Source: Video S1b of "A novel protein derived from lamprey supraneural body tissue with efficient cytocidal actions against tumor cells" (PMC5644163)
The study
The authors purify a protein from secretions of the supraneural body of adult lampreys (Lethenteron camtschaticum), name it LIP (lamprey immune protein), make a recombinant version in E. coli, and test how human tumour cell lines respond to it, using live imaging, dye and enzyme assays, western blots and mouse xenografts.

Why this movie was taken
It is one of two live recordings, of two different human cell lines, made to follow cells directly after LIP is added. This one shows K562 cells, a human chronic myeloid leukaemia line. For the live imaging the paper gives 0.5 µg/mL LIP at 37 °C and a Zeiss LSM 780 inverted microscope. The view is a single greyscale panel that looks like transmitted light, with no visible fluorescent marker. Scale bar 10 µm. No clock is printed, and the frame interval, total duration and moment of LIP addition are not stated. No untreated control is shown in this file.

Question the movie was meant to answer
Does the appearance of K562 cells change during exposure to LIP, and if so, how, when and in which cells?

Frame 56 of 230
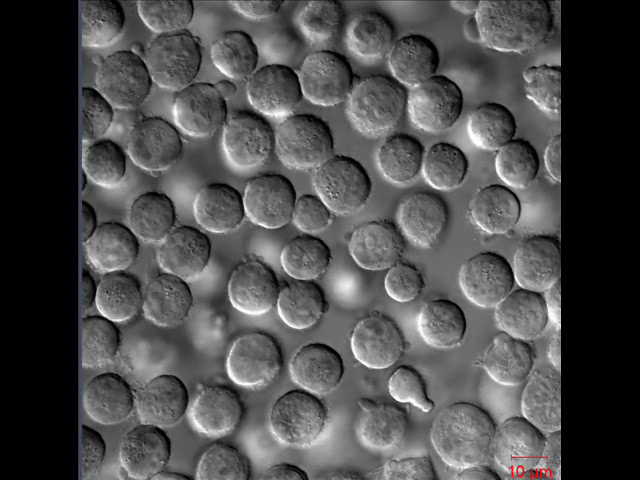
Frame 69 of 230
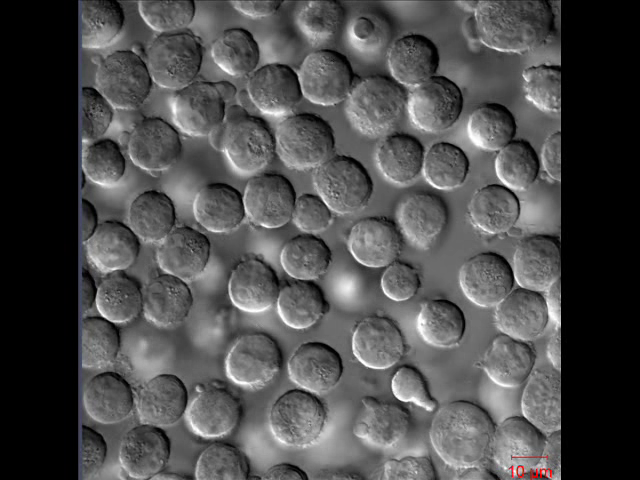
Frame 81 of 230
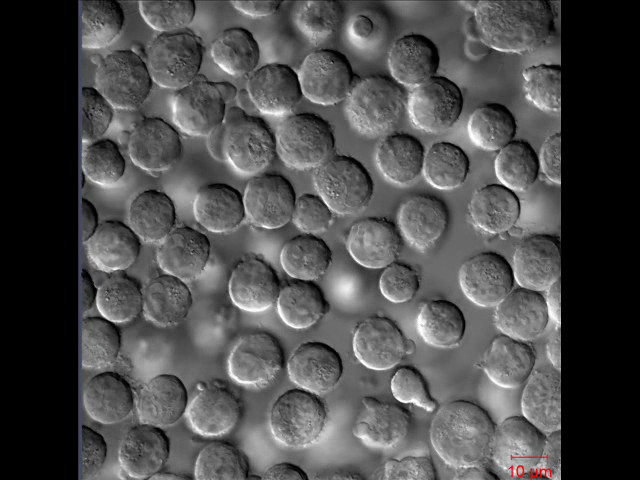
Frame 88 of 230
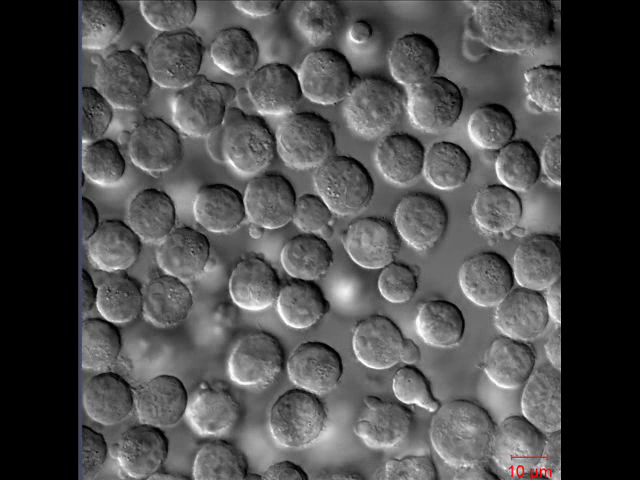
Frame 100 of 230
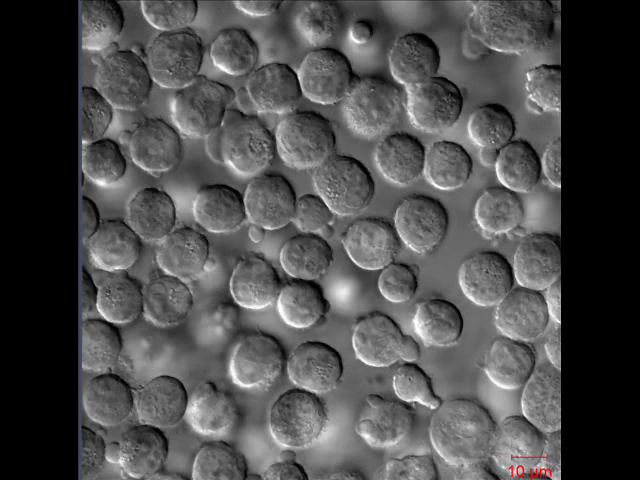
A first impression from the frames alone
A dormant knob becomes a bleb that grows, then arrests without retracting. A knob about 2 µm wide sits on this edge with little change through frames 53-72, swells over the next images (79-92) to about 5 µm, then stays nearly fixed to frame 118 as the shoulder draws toward it. The three phases (small stable detachment, sudden expansion, arrest) are seen in one cell during steady focus. Healthy blebs normally retract soon after expansion. One guess is that a threshold, such as calcium entry, pore number or cortex rupture, separates initiation from expansion. The bleb might then stop by pressure equalisation rather than by a rebuilt contractile cortex. The notes describe the growth but not the latency and plateau.

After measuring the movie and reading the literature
A bleb swells, pauses, then sinks back
In one leukaemia cell exposed to a lamprey toxin, a large membrane bubble appears at the site of a small lasting knob, holds its size for several images and then appears to shrink back towards the cell, so it does not stay frozen as first thought.

There is no untreated film, z-stack, clock or reporter, so nothing here tests a cause. The question was whether one K562 cell shows a dormant knob that becomes a bleb and then freezes. The film repeats each image about six times, so frames 46-118 contain only 13 images.

Much of the description holds. A bump is present by frame 50 and a knob about 1.7 µm across persists in the next three images. By frames 76-81 a bleb about 3 µm tall occupies the site, by 82-87 about 4 µm with a base near 7 µm, and its tip stays at 3.9-4.0 µm from 93 to 124. In-plane drift is negligible and field sharpness nearly steady.

Two parts do not hold. First, the knob need not be the precursor. In frames 69-75 the knob and a faint larger outline are visible together. In the MCF-7 film a knob lasts about five images while a separate bleb grows beside it. A lasting knob stage occurs in 1 of 5 K562 blebs and 0 of 3 MCF-7 blebs.

Second, the bleb probably does not stay arrested. The first reader stopped at 118. After a refocus at 125-134, the upper flank recedes by 2.2-2.5 µm between frames 140 and 171 with a sharp rim, while sharpness in this cell is flat. Against this, the lower flank barely moves, one track loses contrast, and two neighbour regions lose sharpness, so tilt or sliding could contribute; I put true resorption at about 70%. Two blebs on one other cell recede mostly before the refocus. One bleb, L, holds without receding for about eight images.

The best reading is ordinary blebbing in treated cells: expansion, a pause, slow reabsorption. Calcium, pore number, cortex rupture and pressure balance are untested. In MCF-7, two of three blebs level off.

The paper reports blebbing and swelling, but I found no single-bleb kinetics. Its Fig. 3b K562 PBS and LIP panels appear to be the start and end of this same field. Blebs that grow and then retract as cells round up are reported for another pore-former (PMC6586354). Growth thresholds and steady size by force balance are established (PMC5709380; PMC3989058). What is left as new is one uncertain latency of three or four images. Interest is low. Testing it needs timed z-stacks, an actin reporter and untreated cells.

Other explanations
1. Separate bleb rising beside or below the knob, so no dormant precursor (about 50%; compatible with the best explanation). For: two outlines in frames 69-75; MCF-7 bleb A forms beside a knob present at 192-217; 0 of 4 other K562 blebs has a knob stage. Against: same site within about 1-2 µm, and the knob is not distinct after 82.
2. Knob as true precursor with a latency (about 35%). For: same site and order. Against: 1 of 5 K562 blebs, 3-4 images long.
3. Focus, tilt or sliding along the edge (about 30% for the later recession, about 10% for the growth). For: refocus at 125-134, lower flank nearly still, 8 degree rim fades; the faint outline at 69-75 may be an out-of-focus edge. Against: upper flank stays sharp while receding; for the growth, shift at most 0.1 px and field sharpness 35-39.
4. Permanent arrest by pressure balance (about 10%). For: flat tip for 6-7 images; K562 L shows no recession for about 8 images. Against: recession in 3 of 5 K562 blebs.
5. Plateau from contact with neighbours (about 15%). For: the bleb abuts the cell below from about 87. Against: MCF-7 C and D, facing open medium, also level off.

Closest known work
NEAREST: PMC6586354 (opened): a pore-forming cytolysin makes blebs that "grow over time, and then retract into the cell body as the cells rounded up". Same grow-then-retract course; differs in toxin and cell type, and no knob or plateau in the passages read.
PMC5709380 (opened): model plus experiment; blebs form only above a critical weakened-cortex size or pressure, grow to a steady size when membrane forces offset pressure, and retract when the cortex reforms. Same threshold and pressure-balance ideas; no toxin.
PMC3989058 (opened): review; initiation, growth, retraction, threshold tension, and stabilised blebs in migrating cells.
PMC4632591 (opened): model of retraction.
PMC6537362 (opened): later LIP paper, mentions blebbing, no kinetics in the passages read.
PMC7817837 (abstract only): calcium high in expanding and lower in retracting blebs.
LEFT AS NEW: only the several-image knob before expansion, in one ambiguous bleb.

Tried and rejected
A tracker taking the strongest gradient within 8 px of the last position failed because the tip jumps about 12 px; replaced by a path search. That search is reliable for 87-129, but at 12-20 degrees it misses the bleb of 76-81 and jumps inward later, so its median after 140 is not used, and its control arcs at 300 and 320 degrees jump to other cells late. The late part was redone with unclipped rim gradients, which supports recession on the upper flank and not on the lower one. The 4 and 8 degree positions at 117-124 in a check (43-45 px) may include the neighbouring cell and are not used. The brightest-point read-out of the TR-upper rim in a check locks onto the old cell edge in most images before 111; only 93, 99 and 111 onward are used, with the kymograph of a check. The circle fit changes with focus and is not evidence of swelling. Lateral drift was rejected. Arrest without later shrinkage was rejected by following the bleb past 118.

